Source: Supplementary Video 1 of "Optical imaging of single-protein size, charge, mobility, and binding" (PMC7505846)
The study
The authors tether single purified proteins to an indium tin oxide (ITO) coated slide with a 63 nm flexible polymer (PEG), drive them up and down with an alternating electric field, and image the evanescent light they scatter, without labels, to measure their properties. There are no cells.

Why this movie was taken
It is part of the test that single goat IgG molecules are imaged. Left: one oscillating IgG (potential amplitude 9 V, 80 Hz), 4 × 4 µm. Colour shows image contrast at the driving frequency after Fourier filtering (scale 2–4 × 10⁻³), integrated over 1 s. A protein gives a bright spot with a parabolic tail, an interference pattern and not the molecule's shape. Right: size change (nm) against time (s), with diameter derived from image contrast. 100× diluted PBS flows for the first 25 s, then 130 nM anti-IgG is introduced; printed labels name the solution ("Buffer", "Anti-IgG"). The printed clock runs from 1 to 70 s over 70 frames.

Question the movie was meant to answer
Do the image contrast and apparent size of a single tethered IgG change over time when anti-IgG is supplied, and if so, when and by how much?

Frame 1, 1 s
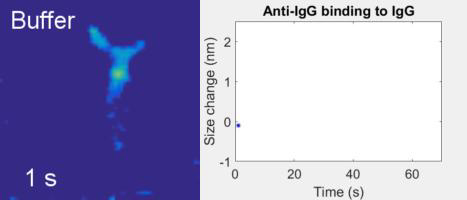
A single goat IgG, an antibody of about 150 kDa and roughly 10 nm across, is held on the ITO surface by a flexible 63 nm PEG tether. Because the protein carries net charge, the alternating field pulls it toward and away from the electrode 80 times a second. The evanescent light fades steeply with height, so the IgG scatters more near the surface and less when the tether is extended, and filtering at 80 Hz picks out this moving molecule from the static background. A larger protein scatters more, so contrast is converted to diameter. The authors describe the 9 V drive as the plateau regime, where the tether is presumably pulled close to its limit on each swing, so a modest change in charge should matter little, though a changed swing could still alter the reading.

The experiment will ask whether anti-IgG, another antibody that recognises epitopes on this IgG, docks onto it and adds mass. One IgG has several epitopes, so more than one partner could in principle bind.

For now the IgG is in dilute buffer with no partner, and it is oscillating: one modest contrast peak stands out from a quiet background. The forked pattern is interference about 1.5 µm long, over a hundred times the molecule's size, so its likeness to a Y-shaped antibody is coincidental. The first size change, about −0.1 nm, sits near the zero baseline; a single point cannot yet show how much that baseline fluctuates.

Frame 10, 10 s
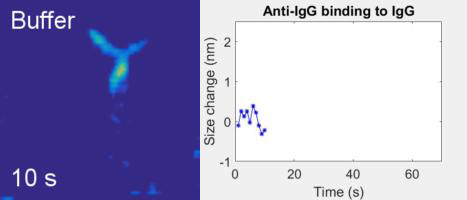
The IgG stays tethered and keeps oscillating in plain buffer, with no lasting change in apparent size, as expected when there is no partner to bind. Its contrast peak holds its place through all ten seconds, so the molecule has neither detached nor stopped responding to the field.

The size readings now show the baseline scatter that one point could not: they wander between about −0.3 and +0.4 nm around zero. The fall from 6 to 9 s stays within this spread and is not evidence of shrinkage or lost mass. Each reading averages about 80 swings, so much of the random thermal motion should cancel. What remains is probably detection noise, perhaps with slower changes in how the IgG is oriented or how far it swings.

As a rough guide, one equal-sized antibody docking would double the volume and widen a compact 10 nm particle by about 2.6 nm, well above this scatter.

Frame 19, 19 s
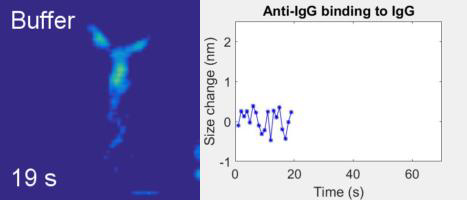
The IgG is still alone in buffer and oscillating on its tether, with no lasting change in apparent size. Its readings keep crossing zero without drift, so there is no sign that the protein is unfolding, losing mass or sticking to the surface. A slow loss of charge could go unseen, because contrast should depend little on charge in this drive regime.

The baseline scatter is slightly wider than it looked at 10 s, now about −0.5 to +0.4 nm. The reading drops to nearly −0.5 nm at 12 s and is back near +0.3 nm a second later, too brief and reversible to be lost mass. Such jumps favour detection noise, though the slower dip and recovery from 15 to 19 s leaves room for small changes in swing or orientation.

At 19 s the contrast peak is weaker but the tail longer, while the size reading is positive, so the estimate probably draws on more of the interference pattern than its brightest point. A binding step should exceed this scatter and persist.

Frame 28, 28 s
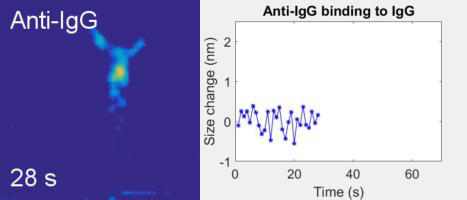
The IgG has just been offered its partner but shows no sign yet of having bound it. The solution changes to 130 nM anti-IgG after 25 s, and the readings at 26 to 28 s (about +0.25, −0.05 and +0.2 nm) stay inside the buffer scatter, which a brief dip at 20 s widened slightly to about −0.55 to +0.4 nm. The contrast peak is stronger than at 19 s, but it was about as strong at 23 s, still in buffer, so this is not added mass.

A delay is plausible. Anti-IgG must first replace the buffer around the tether, then meet an epitope in a workable orientation. At association rates typical of antibodies (10⁵ to 10⁶ per molar per second), 130 nM gives an average wait of roughly 8 to 80 s per accessible site. The steady baseline also suggests that the solution change itself barely alters the IgG's swing, though anti-IgG may not yet have fully arrived.

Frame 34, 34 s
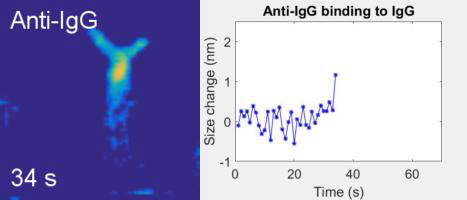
The IgG has probably just gained its first anti-IgG partner, about 9 s after the solution change and at the early end of the expected wait. Its apparent size jumps from about +0.3 nm at 33 s to nearly +1.2 nm at 34 s, three times the highest buffer reading, while the contrast peak and upper tail strengthen together at an unchanged position. An abrupt rise suits a single docking event, but one reading cannot yet show that the partner stays.

The step is smaller than my 2.6 nm estimate for one added antibody. Docking partway through the 1 s integration would dilute it, or the partner may add extended rather than compact volume; a reduced swing could also hide mass, though the plateau drive makes that less likely.

Something had already begun before the jump. From 28 to 33 s the readings stayed positive, about +0.2 to +0.5 nm, without the dips seen in buffer, and the IgG's contrast rose slightly with them. A second faint contrast patch also appeared about 2 µm to one side, clearest at 31 and 32 s, where buffer had shown almost nothing. That weakens my earlier view that the solution change barely matters: arriving anti-IgG may adsorb near the IgG, bind a neighbouring tethered molecule or slightly alter the local swing.

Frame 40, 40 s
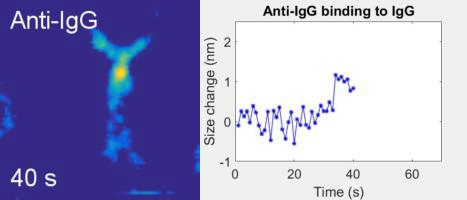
The IgG has kept its gain for seven readings in a row, so the jump at 34 s was not a stray reading and stable docking of an anti-IgG is now the best explanation. Apparent size holds at about +1.0 to +1.2 nm through 38 s, then slips to about +0.8 nm at 39 and 40 s, still above every reading before the step. The contrast peak stays strong in the same place and its tail lengthens. In a related single-molecule assay IgA left anti-IgA at only about 10⁻⁴ per second (PMC9051210), so retention is expected.

The slip fits within the buffer scatter, and the peak is no weaker at 40 s, so it is not evidence of release. A small shift of the complex in orientation or swing is possible.

The faint patch beside the IgG now shows every second and is stronger, while other weak patches at the field margins do not brighten. A uniform increase in swing across the surface is therefore less likely than more protein arriving locally, perhaps a neighbouring IgG gaining its own partner or anti-IgG adsorbing.

Partial integration no longer explains the small step, as I suggested at 34 s, because later full-second readings did not climb. My compact-sphere estimate may be too simple, or the swing may be slightly reduced; the movie cannot separate these.

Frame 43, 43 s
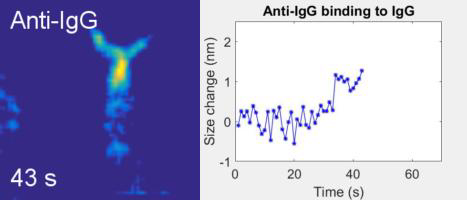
The IgG still appears to be holding its anti-IgG partner, and the slip at 39 to 40 s has reversed. Apparent size climbs from about +0.8 to +1.3 nm in three small steps while the contrast peak strengthens and lengthens in place. This recovery weakens the idea that the partner was letting go, since release should drop the reading back toward zero.

The rise is probably not a second docking. Such an event should appear as an abrupt jump, as at 34 s, whereas this climb is gradual and ends barely above the first plateau. Slow change in the complex's orientation or swing could produce it, as could noise; a second antibody touching briefly is possible but unsupported.

Ten readings since the step average about +1.0 nm and span only about 0.5 nm, half the buffer range. That is probably because a stronger scatterer is measured with less relative noise, though ten points are few.

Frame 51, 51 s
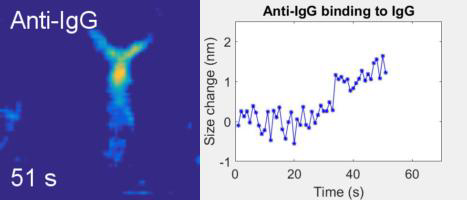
The IgG still holds its first partner, and its apparent size has edged up without a clean second step. Readings from 44 to 46 s average about +1.1 nm, as just after docking, whereas those from 47 to 51 s average about +1.4 nm. The higher group is uneven: about +1.5 to +1.65 nm at 47, 48 and 50 s, but about +1.1 and +1.2 nm at 49 and 51 s, while the contrast peak stays in place and strengthens only gradually.

If a second anti-IgG added as much apparent volume as the first, the reading should settle near +1.8 nm. The highest readings approach that but do not hold, so a brief contact at another epitope is possible, as is a slow change in swing on top of noise. Stable second docking is not shown.

I suggested at 43 s that noise had halved after docking; the readings since the step now span about 0.9 nm, close to the buffer range, although the higher level since 47 s contributes to that spread.

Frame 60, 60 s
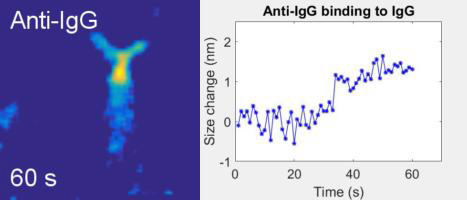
The IgG and its anti-IgG partner have settled into a steady complex, now held for about 26 s. Apparent size stays between about +1.2 and +1.5 nm from 52 to 60 s, averaging +1.3 nm as in the previous eight seconds, so the small rise near 47 s has lasted but gone no further. The excursions near +1.6 nm did not become a new level, which weakens the case for a stable second docking. The contrast peak holds its place; it looks brighter at 57 and 60 s without a higher size reading, so that gives no evidence of added mass.

Other epitopes may be blocked by the first partner, face the tether, or simply not have been hit yet.

These nine readings span only about 0.25 nm, against 0.7 nm or more over similar stretches in buffer. A slightly stronger scatterer, my explanation at 43 s, seems too small an effect to account for all of this. The larger complex may swing or tumble more steadily, but the eight readings between the solution change and docking already spanned only about 0.5 nm, so the new solution may have contributed, and chance remains possible.

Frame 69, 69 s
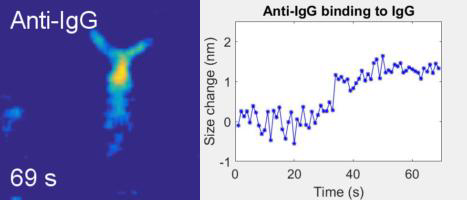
The IgG and its anti-IgG partner remain a stable complex, now held for about 35 s with no sign of release or of a second docking. Apparent size averages about +1.3 nm from 61 to 69 s, as in the previous nine seconds, and a sag to about +1.05 nm at 63 s recovers within a second. The contrast peak stays in place, flickering at first and then strengthening from 66 to 69 s without a matching rise in size. One molecule cannot give an off-rate, but holding this long makes a bound lifetime of only a few seconds unlikely.

These readings span about 0.4 nm, so the 0.25 nm span I noted at 60 s was partly chance, though the complex still scatters less than the IgG did in buffer.

Overall, one abrupt gain at 34 s and a smaller rise near 47 s took the IgG from near zero to about +1.3 nm. For a compact 10 nm sphere that is roughly 45% more volume, so a whole antibody is still under-read, perhaps because the complex is extended or swings less. The faint patch beside the IgG has also persisted, so whatever anti-IgG brought there stayed too. The movie includes no non-binding protein as a control.

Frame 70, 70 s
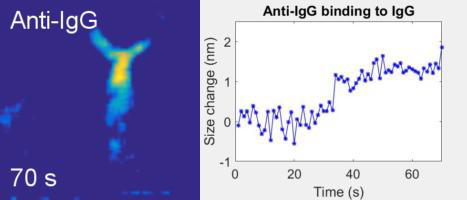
The complex ends the movie with its largest apparent size, and whether the IgG has just gained a second anti-IgG cannot be decided. The reading jumps from about +1.3 nm at 69 s to nearly +1.9 nm, above every earlier value. The contrast peak is broader but barely stronger than a second before, and it had been strengthening since 66 s; at 34 s, by contrast, image and reading jumped together.

The jump in the reading suits a second docking, and other epitopes may still be open, but the lack of an equal jump in contrast weakens that view. The value also matches the +1.8 nm I expected for two partners, but that assumed a +1.0 nm first gain; starting from the later +1.3 nm level, an equal added volume would give about +2.4 nm. Docking partway through the last second could account for the shortfall. However, a rise of the same size at 50 s reversed within a second, so noise, a brief contact or a momentary larger swing remains possible.

What the movie does support is one lasting gain, beginning 9 s after anti-IgG was introduced and held for 36 s, probably one bound antibody.

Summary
A single goat IgG is held on the ITO surface by a flexible PEG tether, and its net charge lets the alternating field swing it 80 times a second. The scattered evanescent light reports this motion and is converted to apparent diameter. The 9 V drive is in the plateau regime, so added mass should dominate over modest charge changes, though a changed swing could still alter the reading. In buffer (1 to 25 s) the IgG kept oscillating in place, its apparent size scattering between about −0.55 and +0.4 nm without lasting change. Anti-IgG was introduced after 25 s. Readings from 28 to 33 s stayed positive, then jumped from +0.3 to nearly +1.2 nm at 34 s, probably as one anti-IgG docked on an epitope. The gain held near +1.0 nm to 46 s, then near +1.3 nm from 47 to 69 s. A second, fainter contrast patch appeared about 2 µm away at about 31 s and persisted. No release was seen. The last reading, at 70 s, reached nearly +1.9 nm, possibly a second docking.

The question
Yes, the apparent size changes: it is flat in buffer, steps up by about 0.9 nm between 33 and 34 s, roughly 9 s after anti-IgG was introduced, and settles near +1.3 nm. Contrast strengthens at the same position, with its largest one-second rise also at 34 s, though it goes on rising slowly afterwards and flickers. The movie answers when and by how much clearly for this molecule, but only partly shows why. Abruptness and persistence suit binding, yet there is one IgG, no non-binding control, and no separate measure of swing. The 70 s rise is a single point, with little change in contrast from 69 s, and remains undecided.

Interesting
First, changes began before the step. From 28 to 33 s the readings lost their negative dips, the IgG's contrast rose slightly and the neighbouring patch appeared, growing until about 46 s. Anti-IgG may be adsorbing nearby, a neighbouring IgG may be gaining a partner, or the local swing may change; other weak patches at the field margins did not brighten, which argues against a uniform change. That the patch appeared is fairly certain, its cause is not; a non-binding IgG at 130 nM and a wider field would help.

Second, apparent size rose again near 47 s, from about +1.0 to +1.3 nm, better described by a small shift in level than by steady creep, although image contrast rose more gradually. The total is roughly 45% more volume for a compact 10 nm sphere, not the doubling expected from a whole antibody. The complex may reorient or be extended. The shortfall is fairly certain if the sphere estimate holds, its cause is not; varying voltage and frequency and repeating with Fab fragments would help.

Third, readings scattered less once the complex settled (about 0.4 nm span from 61 to 69 s, against 0.7 nm or more over similar buffer stretches). A larger complex may move more steadily, but scatter had already fallen between the solution change and docking, so the solution may contribute. The drop is clear, the cause of low confidence; compare fluctuations before and after binding across many molecules.

